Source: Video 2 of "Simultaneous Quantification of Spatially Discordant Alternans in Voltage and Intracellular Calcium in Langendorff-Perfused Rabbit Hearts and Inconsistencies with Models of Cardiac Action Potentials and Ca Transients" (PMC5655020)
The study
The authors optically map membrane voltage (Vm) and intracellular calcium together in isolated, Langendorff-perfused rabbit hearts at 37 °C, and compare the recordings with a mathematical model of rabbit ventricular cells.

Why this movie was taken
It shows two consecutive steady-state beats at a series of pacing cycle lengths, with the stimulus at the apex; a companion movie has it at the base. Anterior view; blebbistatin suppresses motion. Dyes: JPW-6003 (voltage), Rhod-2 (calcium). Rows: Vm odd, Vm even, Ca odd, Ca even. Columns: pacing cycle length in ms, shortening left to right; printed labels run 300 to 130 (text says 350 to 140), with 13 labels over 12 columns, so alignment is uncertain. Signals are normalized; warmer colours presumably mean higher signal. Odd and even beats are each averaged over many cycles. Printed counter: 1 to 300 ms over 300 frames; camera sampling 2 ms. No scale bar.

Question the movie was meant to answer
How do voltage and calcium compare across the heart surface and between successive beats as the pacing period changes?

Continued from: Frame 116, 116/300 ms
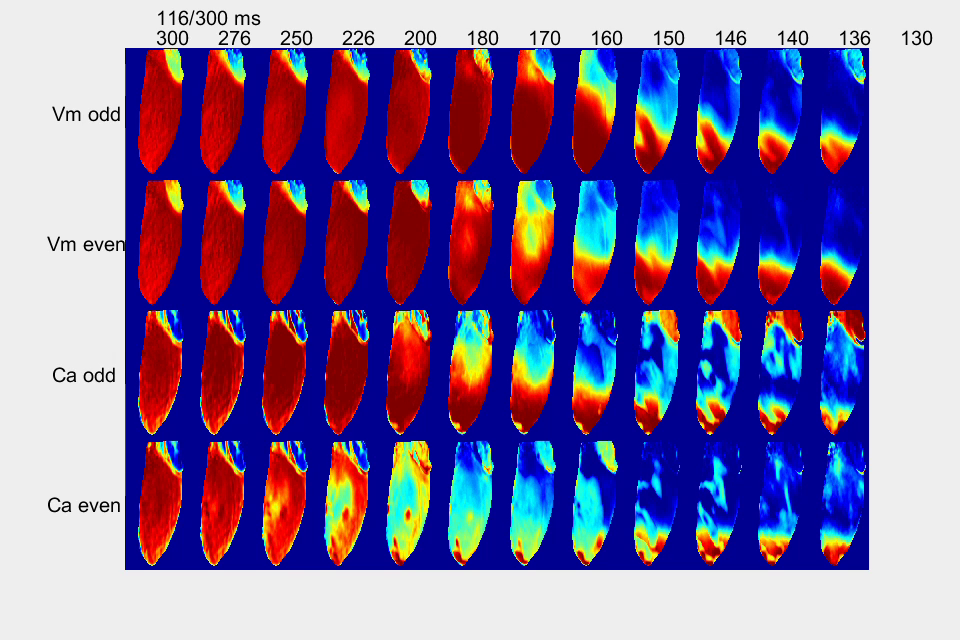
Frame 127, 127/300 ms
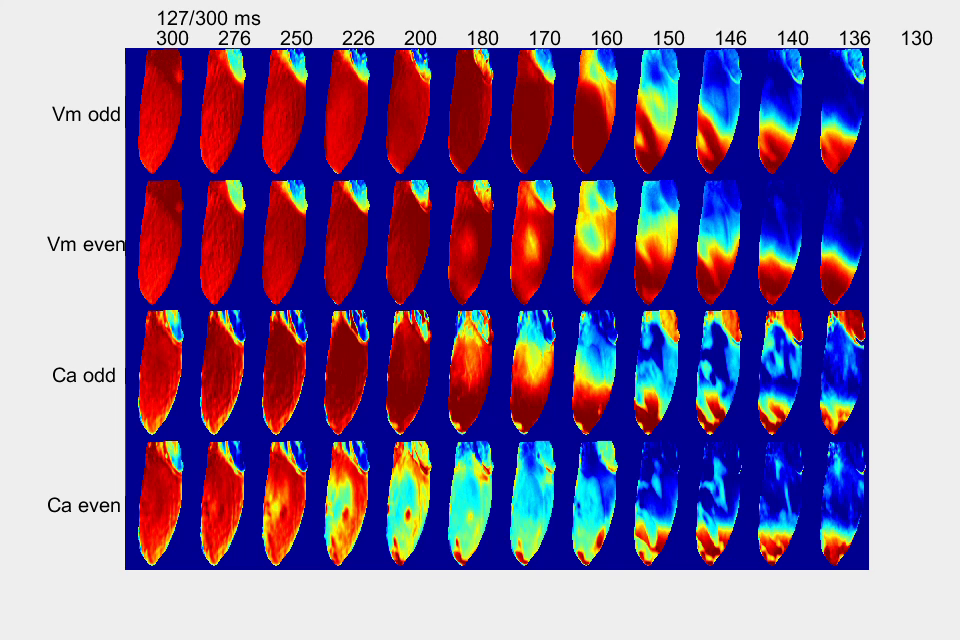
The even beat is now excited almost everywhere in the sixth and seventh columns, but a mid-ventricular island reaches a lower JPW-6003 voltage than its surroundings. The island began its upstroke before the base did, so it is not simply the last region to be reached; its myocytes rise slowly and to a smaller level. The eighth column now repeats the pattern. This region was slowest to repolarize after the previous beat, so its sodium channels are probably still recovering when the wave arrives.

Excitation still recruits little calcium release there. Odd-beat Rhod-2 calcium climbs through the mid-ventricle in both columns, while even-beat calcium is flat. The sixth-column response left open earlier now looks weak in this region rather than merely due later. Toward the base, though, even-beat calcium has begun to rise, most clearly in the sixth column.

In the ninth and tenth columns, voltage rises diffusely ahead of the apical front, now extending farther on even beats.

At the longest cycle, the appendage has depolarized fully on both beats and its calcium is beginning to rise; the second column's appendage follows. This supports retrograde conduction, though synchronized atrial activity remains possible.

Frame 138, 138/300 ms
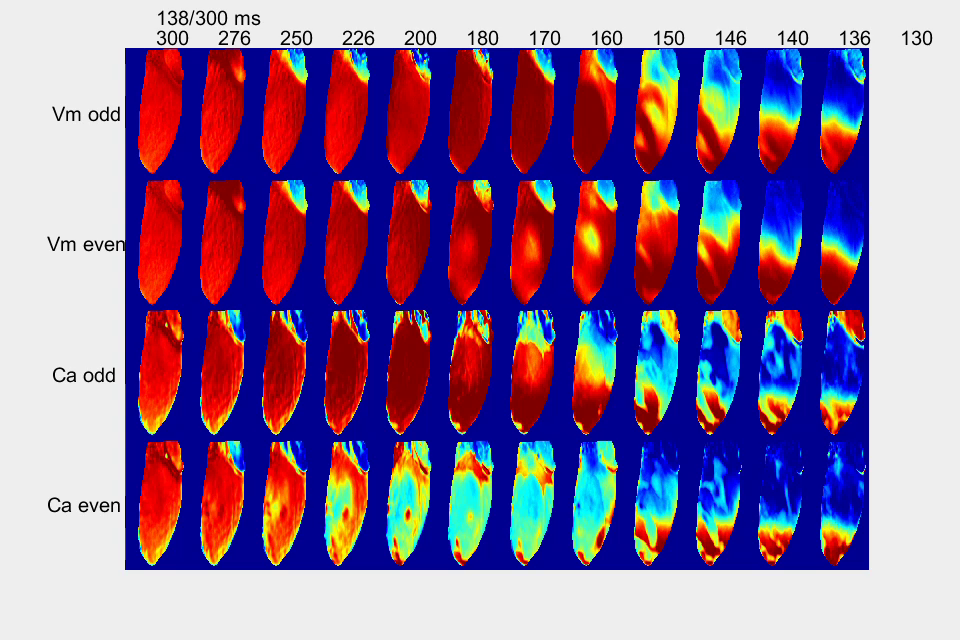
The ventricle is now excited almost throughout on even beats, with the mid-ventricular islands still below their surroundings. In the eighth column the island's JPW-6003 voltage keeps rising slowly, while the seventh's is levelling off near 80% of its odd-beat peak. Slow recovery there therefore has not blocked the wave, but it has probably weakened the action potential.

Odd-beat Rhod-2 calcium climbs through the mid-ventricle in the sixth to eighth columns, while even-beat calcium there barely gains, so excitation still recruits little release. The base differs: in the sixth and seventh columns its even-beat calcium rises clearly, in both to about the odd-beat level. Release machinery there has probably recovered better, making alternans regionally graded, perhaps discordant.

In the ninth and tenth columns even-beat voltage still spreads farther, the reverse of the seventh and eighth columns earlier, while the odd-beat ninth column shows a curved, uneven front. Calcium ahead of these fronts hardly responds.

At the longest cycle, appendage calcium has now followed its voltage, and the second column's appendage has depolarized. Apical ventricular calcium there is falling ahead of voltage.

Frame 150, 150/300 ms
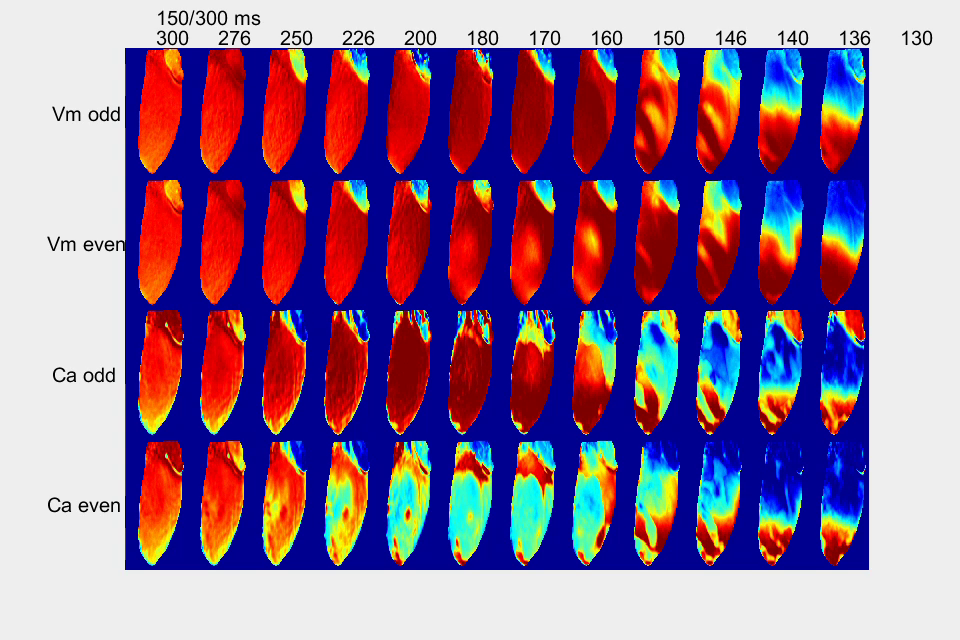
The ventricle is now showing beat-to-beat alternans that reverses between regions. In the sixth and seventh columns, the base has a high Rhod-2 band on even beats but lower calcium on odd beats, while odd-beat calcium dominates the mid-ventricle. The eighth column's appendage-side margin also favours the even beat. This strengthens the case for spatially discordant alternans, probably reflecting regional differences in sarcoplasmic reticulum recovery, although later odd-beat release could still narrow the gap.

The even-beat mid-ventricular islands have stopped rising in the sixth and seventh columns and rise only slowly in the eighth, so these myocytes are probably firing smaller action potentials, not just late ones.

In the ninth column, even-beat JPW-6003 voltage nears completion, while odd-beat waves curl around a slower mid-ventricular patch in the ninth and tenth. Calcium follows weakly.

At the longest cycle, the appendage is already repolarizing while its calcium stays high, consistent with a short atrial action potential, and the third column's appendage begins depolarizing.

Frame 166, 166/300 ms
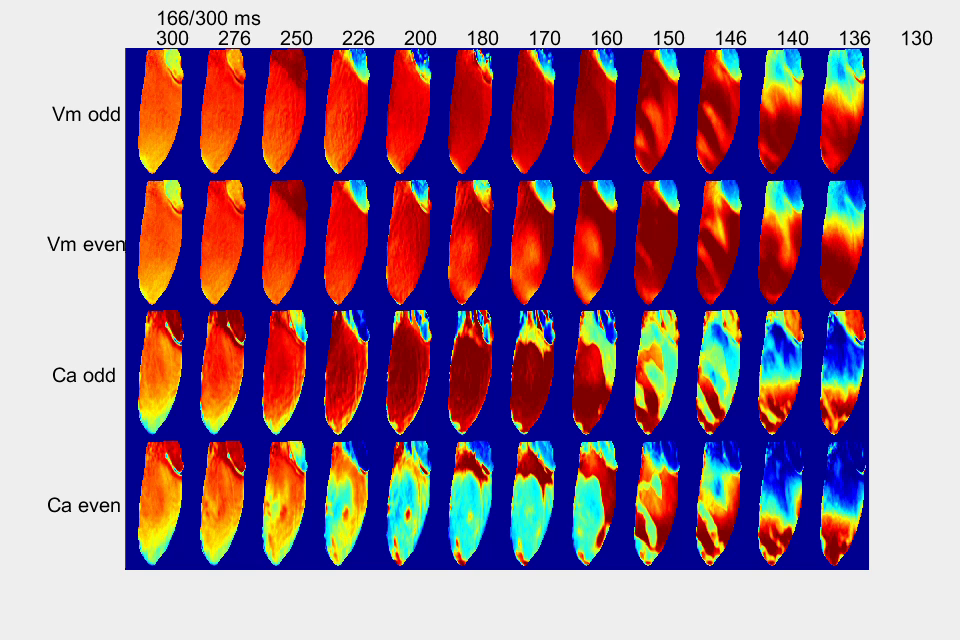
The ventricle is now settling into a mosaic of regions that release calcium strongly on opposite beats. In the seventh column, the basal even-beat Rhod-2 band stays high while the odd-beat base remains intermediate. Late odd-beat release has therefore not closed the gap, supporting spatially discordant alternans. The eighth column extends the even-beat advantage along the appendage-side margin. In the ninth, even-beat calcium climbs beside the appendage, while a low-calcium strip near the apex lies about where odd-beat calcium is high. The boundaries probably mark nodal zones where sarcoplasmic reticulum recovery changes phase.

The even-beat mid-ventricular island is already falling in the seventh column and still filling slowly in the eighth. Both stay below their surroundings within a broader low-calcium territory, suggesting that weak release accompanies smaller action potentials there.

At the shortest cycles, fronts climb toward the base to about the same extent on both beats. At the longest, JPW-6003 voltage is falling fastest at the apex, the first region excited, after its calcium had already declined. The third column's appendage has now depolarized.

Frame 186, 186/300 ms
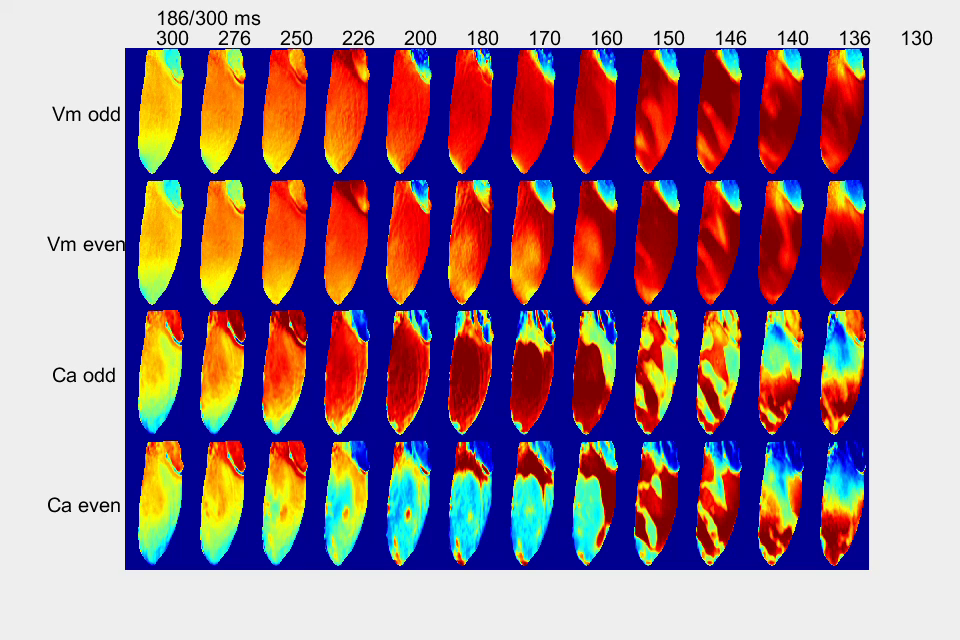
The ventricle is now splitting into interlocking territories that release calcium on opposite beats. In the ninth and tenth columns, Rhod-2 calcium rises in bands, and a strip near the apex that stays low on even beats is high on odd beats. This strengthens the case for spatially discordant alternans, with sarcoplasmic reticulum recovery probably changing phase across narrow nodal zones.

In the sixth and seventh columns, the even-beat mid-ventricular islands are repolarizing ahead of their surroundings, and in the eighth the island has stopped filling, with calcium still low in all three. This supports smaller and also shorter action potentials. A weak transient may drive less inward Na/Ca exchange current, though incomplete channel recovery could also shorten them.

At the two shortest cycles, JPW-6003 voltage has spread through most of the base, slightly higher on odd beats in both, while basal calcium lags.

At the longest cycles, repolarization and calcium decline advance from the apex on both beats. The fourth column's appendage has now depolarized before its calcium rises, as the third column's repolarizes.

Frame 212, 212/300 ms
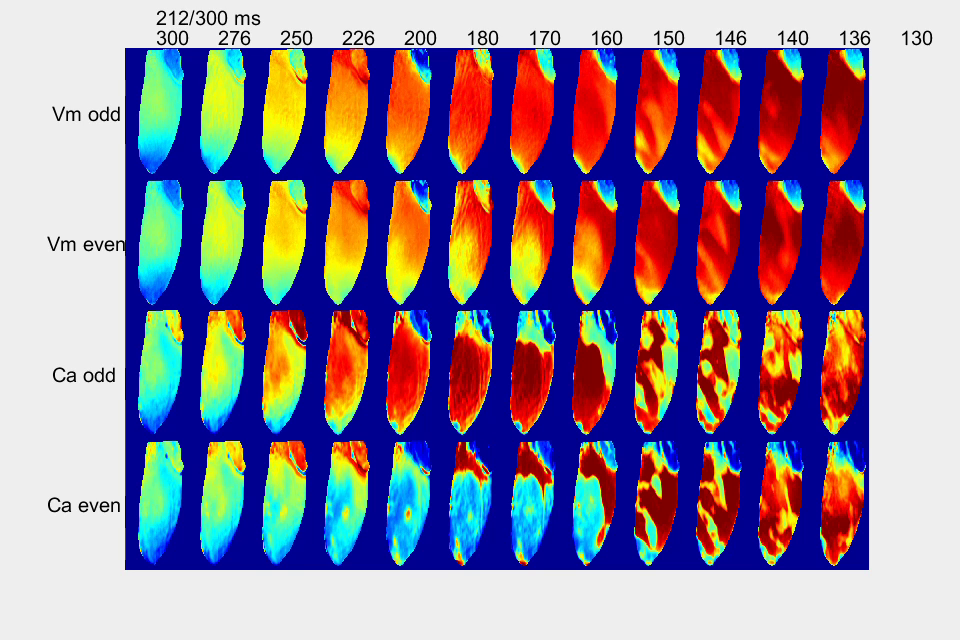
The ventricle is now repolarizing at rates that follow how much calcium each region released. In the fifth to eighth columns, the even-beat mid-ventricle, where Rhod-2 calcium stayed low, loses JPW-6003 voltage well ahead of the same region on odd beats, most clearly in the sixth to eighth. The calcium-rich even-beat base stays depolarized longer. This strengthens the case for positive coupling, in which a larger transient prolongs the action potential, probably through inward Na/Ca exchange, although restitution of membrane currents would also contribute.

In the ninth and tenth columns, calcium has sharpened into an interlocking, largely opposite odd/even mosaic. Voltage differs more gently, with smoother bands, as expected if gap-junction current averages voltage between neighbours while release stays local.

At the two shortest cycles, basal voltage is essentially complete and calcium follows on both beats, with weaker alternation in the twelfth. At the longest cycles, voltage and calcium decline together, apex first. The fourth column's appendage calcium has now risen.

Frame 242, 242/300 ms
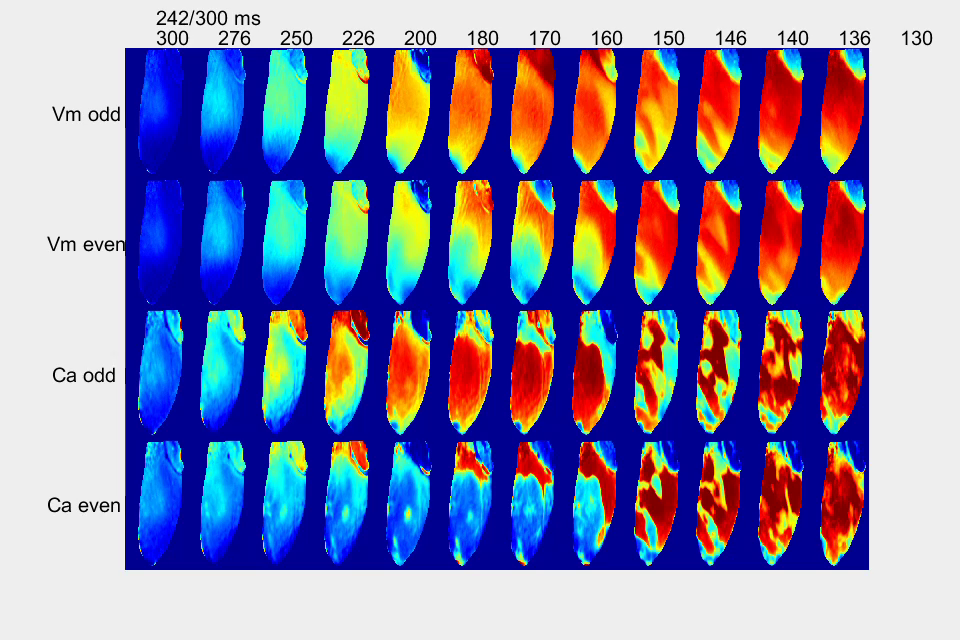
The ventricle is now repolarizing in opposite regional patterns on alternate beats. In the eighth column, odd-beat JPW-6003 voltage falls first along the appendage-side margin, where odd-beat Rhod-2 calcium is low. On even beats that calcium-rich margin stays depolarized while the calcium-poor mid-ventricle has lost nearly half its voltage. This reversal supports discordant alternans with positive calcium-voltage coupling, probably through Na/Ca exchange; in other control rabbit hearts, long action potentials also usually went with large transients (PMC6933003).

At the longest cycle, voltage nears rest while calcium remains modestly elevated, since clearance by SERCA and Na/Ca exchange outlasts repolarization. In the last two columns, basal calcium keeps filling as apical voltage falls; of the fast columns, the twelfth alternates least.

The seventh column's appendage depolarizes only on odd beats and its calcium follows; the eighth begins likewise. That suggests 2:1 retrograde conduction, perhaps through a refractory AV node. The sixth column's appendage has depolarized on both beats, but with slower upstrokes, perhaps because 2:1 conduction of changing phase is mixed in its beat average.

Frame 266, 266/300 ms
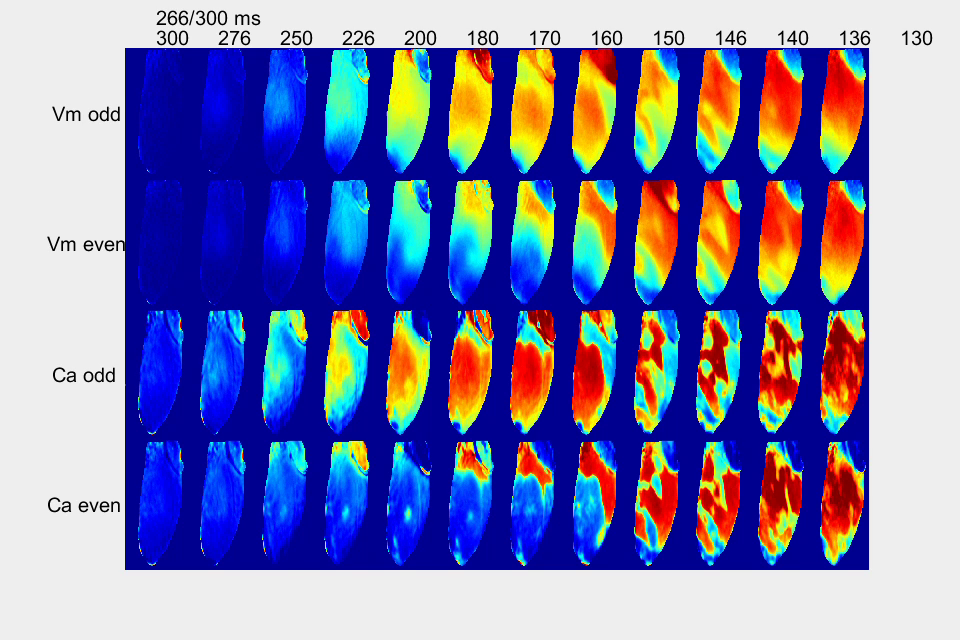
The ventricle is now setting up the unequal starting conditions for its next beat. In the third and fourth columns, JPW-6003 voltage falls faster on even beats, while the odd beat lags behind, and odd-beat Rhod-2 calcium stays higher, about three times as high in the fourth column's mid-ventricle. Calcium alternans is therefore accompanied by action potential alternans in repolarization, even where both beats had similar upstrokes and plateaus.

In the fifth to eighth columns, the even-beat mid-ventricle has fallen to about a third of full voltage, slightly more in the eighth, but on odd beats it remains depolarized and calcium-rich. This fits the residue seen at the start of the even beat: a long, high-calcium beat probably leaves too little time for sodium channels and release machinery to recover.

The eighth column's appendage has depolarized on odd beats and its calcium follows; the ninth's now depolarizes on even beats. Alternate-beat atrial activation thus continues in the opposite phase, supporting 2:1 retrograde conduction. At the shortest cycles, repolarization advances from the apex, with calcium clearing more slowly.

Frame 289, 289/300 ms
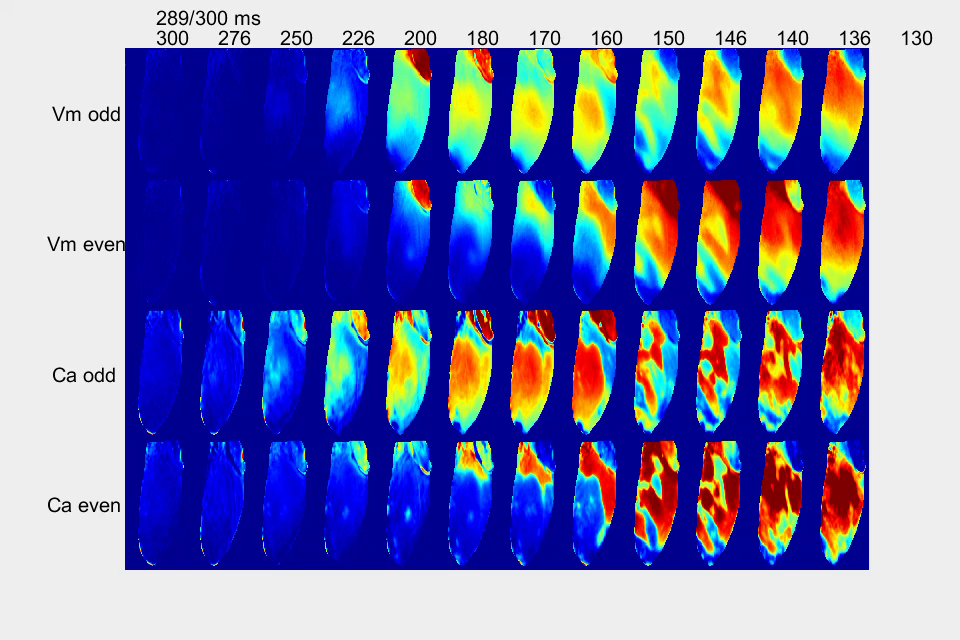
The atria are still following every ventricular beat at moderate rates and only alternate beats at faster ones. In the fifth column, JPW-6003 voltage sweeps the appendage from its inner part to its tip on both beats, and its Rhod-2 calcium is beginning to follow. In the tenth and eleventh, as in the ninth, it depolarizes only on even beats. With stretching removed, the delay from ventricular base to appendage lengthens from about 60 ms at the longest cycle to about 125 ms in the fifth column, then returns to about 60 ms in the alternate-beat columns from the seventh to the tenth. Such progressive delay followed by recovery strongly supports retrograde conduction, probably through an AV node that passes from 1:1 to 2:1 as its recovery time runs out.

The ventricle's fourth column is almost repolarized on even beats, while the odd-beat mid-ventricle keeps some voltage and intermediate calcium. In the fifth to eighth, that odd-beat region still holds substantial voltage and calcium, so it will probably enter the next beat incompletely recovered.

From the ninth onward, odd-beat signals decline while even-beat voltage and calcium ripple slightly upward together with the mosaic unchanged, which is likelier a processing edge effect than renewed release.

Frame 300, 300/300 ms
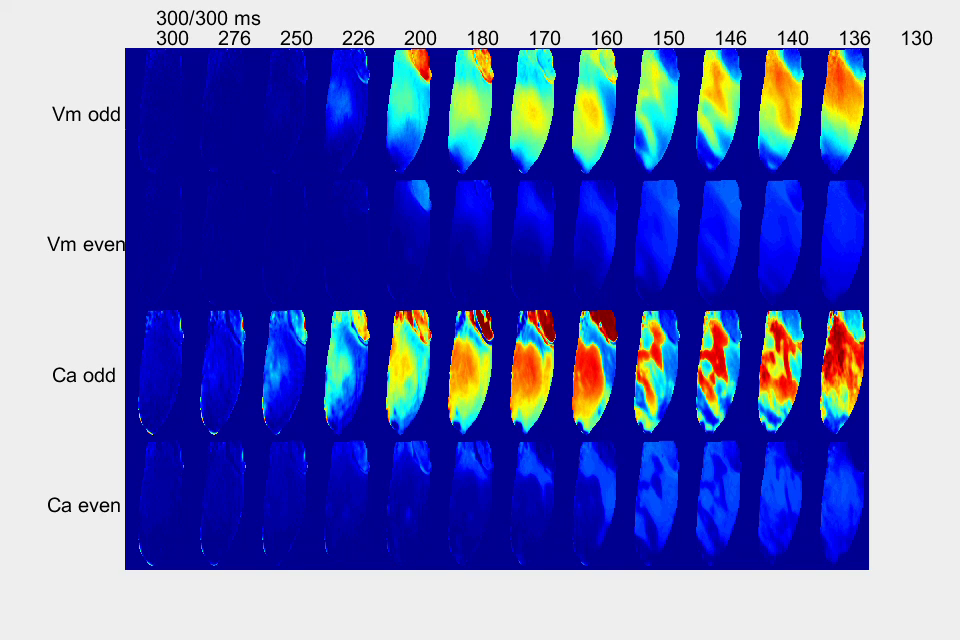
The ventricle is ending its odd beats without full recovery once the cycle is short. The third column's odd-beat JPW-6003 voltage reaches rest while some Rhod-2 calcium remains. In the fourth, the mid-ventricle keeps a little voltage and intermediate calcium, and in the fifth to eighth it keeps substantial amounts of both. That reproduces the residue at the start of the even beat almost exactly in every column, closing the loop: a large, long beat probably leaves sodium channels and release machinery underrecovered for a smaller, shorter one. The fifth column's odd-beat appendage begins repolarizing as its calcium rises further.

The abrupt even-beat collapse is not physiological: voltage and calcium fade together in every region within the last few frames, preserving the mosaic, and the companion recording with basal pacing ends the same way. It is probably an edge effect of resampling the two-beat record. Even-beat recovery is better judged from the state in which the odd beats began, where the shortest cycles stood well above this level.

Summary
Ventricular myocytes coupled by gap junctions conduct each apical stimulus. Depolarization triggers calcium release, then potassium currents restore voltage while SERCA and Na/Ca exchange clear calcium. At the longest cycle, JPW-6003 voltage rose from the apex by 22 ms, had nearly filled the ventricle by 64 ms with the base rising early, and fell first at the apex (clear by 166 ms). Rhod-2 calcium trailed by about 7 ms at the apex and 12 ms at the base, peaked by about 70 ms at the apex and 100 ms mid-ventricle, and led voltage downward at the apex by 138 ms. Each column spans one cycle stretched to the same length: odd beats end exactly as even beats begin. Rescaled, activation timing is unchanged across the five longest cycles, and the apex-to-base journey lengthens only from about 32 to 43–48 ms at the shortest.

With shortening, recovery failed unequally. Mid-ventricular calcium release became large on odd beats and small on even beats (105–116 ms). Next, even-beat upstrokes there became slow and small (116–150 ms) and repolarized early (186–212 ms). At faster rates, regions alternated in opposite phase (150–242 ms), then as a fine mosaic that weakened toward the shortest cycle. Odd beats ended (300 ms) with the residue that began the even beats.

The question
The movie answers this well for pattern and for relative size between beats, which share one scale at each site, but not for absolute magnitude. At long cycles, voltage and calcium match between beats and calcium follows voltage (64, 116 ms). In the third and fourth columns, mid-ventricular even-beat calcium reaches only about 80% and 50% of the odd-beat peak during nearly equal plateaus (116 ms), with voltage differing in repolarization (266 ms). In the sixth to eighth, excitation differs too (116 ms), and calcium-rich regions repolarize later (186–242 ms). Basal or marginal calcium opposes the mid-ventricle in the sixth to eighth; the ninth and tenth form mosaics, sharper in calcium than voltage (186 ms). Labels probably align from the left, since the record length matches the first label, as in the companion movie, but threshold cycle lengths remain tentative. The even-beat fade at 300 ms is a processing edge effect.

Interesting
The appendage depolarizes on every beat at moderate rates but on alternate beats at faster ones, with opposite phase in the eighth and ninth columns (266–289 ms). Its delay after the ventricular base grows from about 60 to 125 ms over the first five columns, then returns to about 60 ms once conduction is 2:1. I am confident of the pattern and fairly confident of retrograde AV-node conduction. Atrial and His electrograms, before and after AV-node ablation, would test it.

The base depolarizes diffusely ahead of the steep surface front (47–64 ms), possibly through deeper muscle or Purkinje fibres. Confidence is moderate, since scattered light could contribute. Transmural electrodes or Purkinje ablation could distinguish these.

A small mid-ventricular spot has high even-beat calcium inside low-calcium tissue (fourth and fifth columns, 116 and 186 ms). Its peak is nearly equal on both beats (over 90%) while its surroundings fall to about two thirds on even beats, so it seems spared from alternans rather than alternating in opposite phase. Confidence is low; a vessel or dye artifact is possible. High-magnification calcium imaging with altered pacing, then histology, would test it.

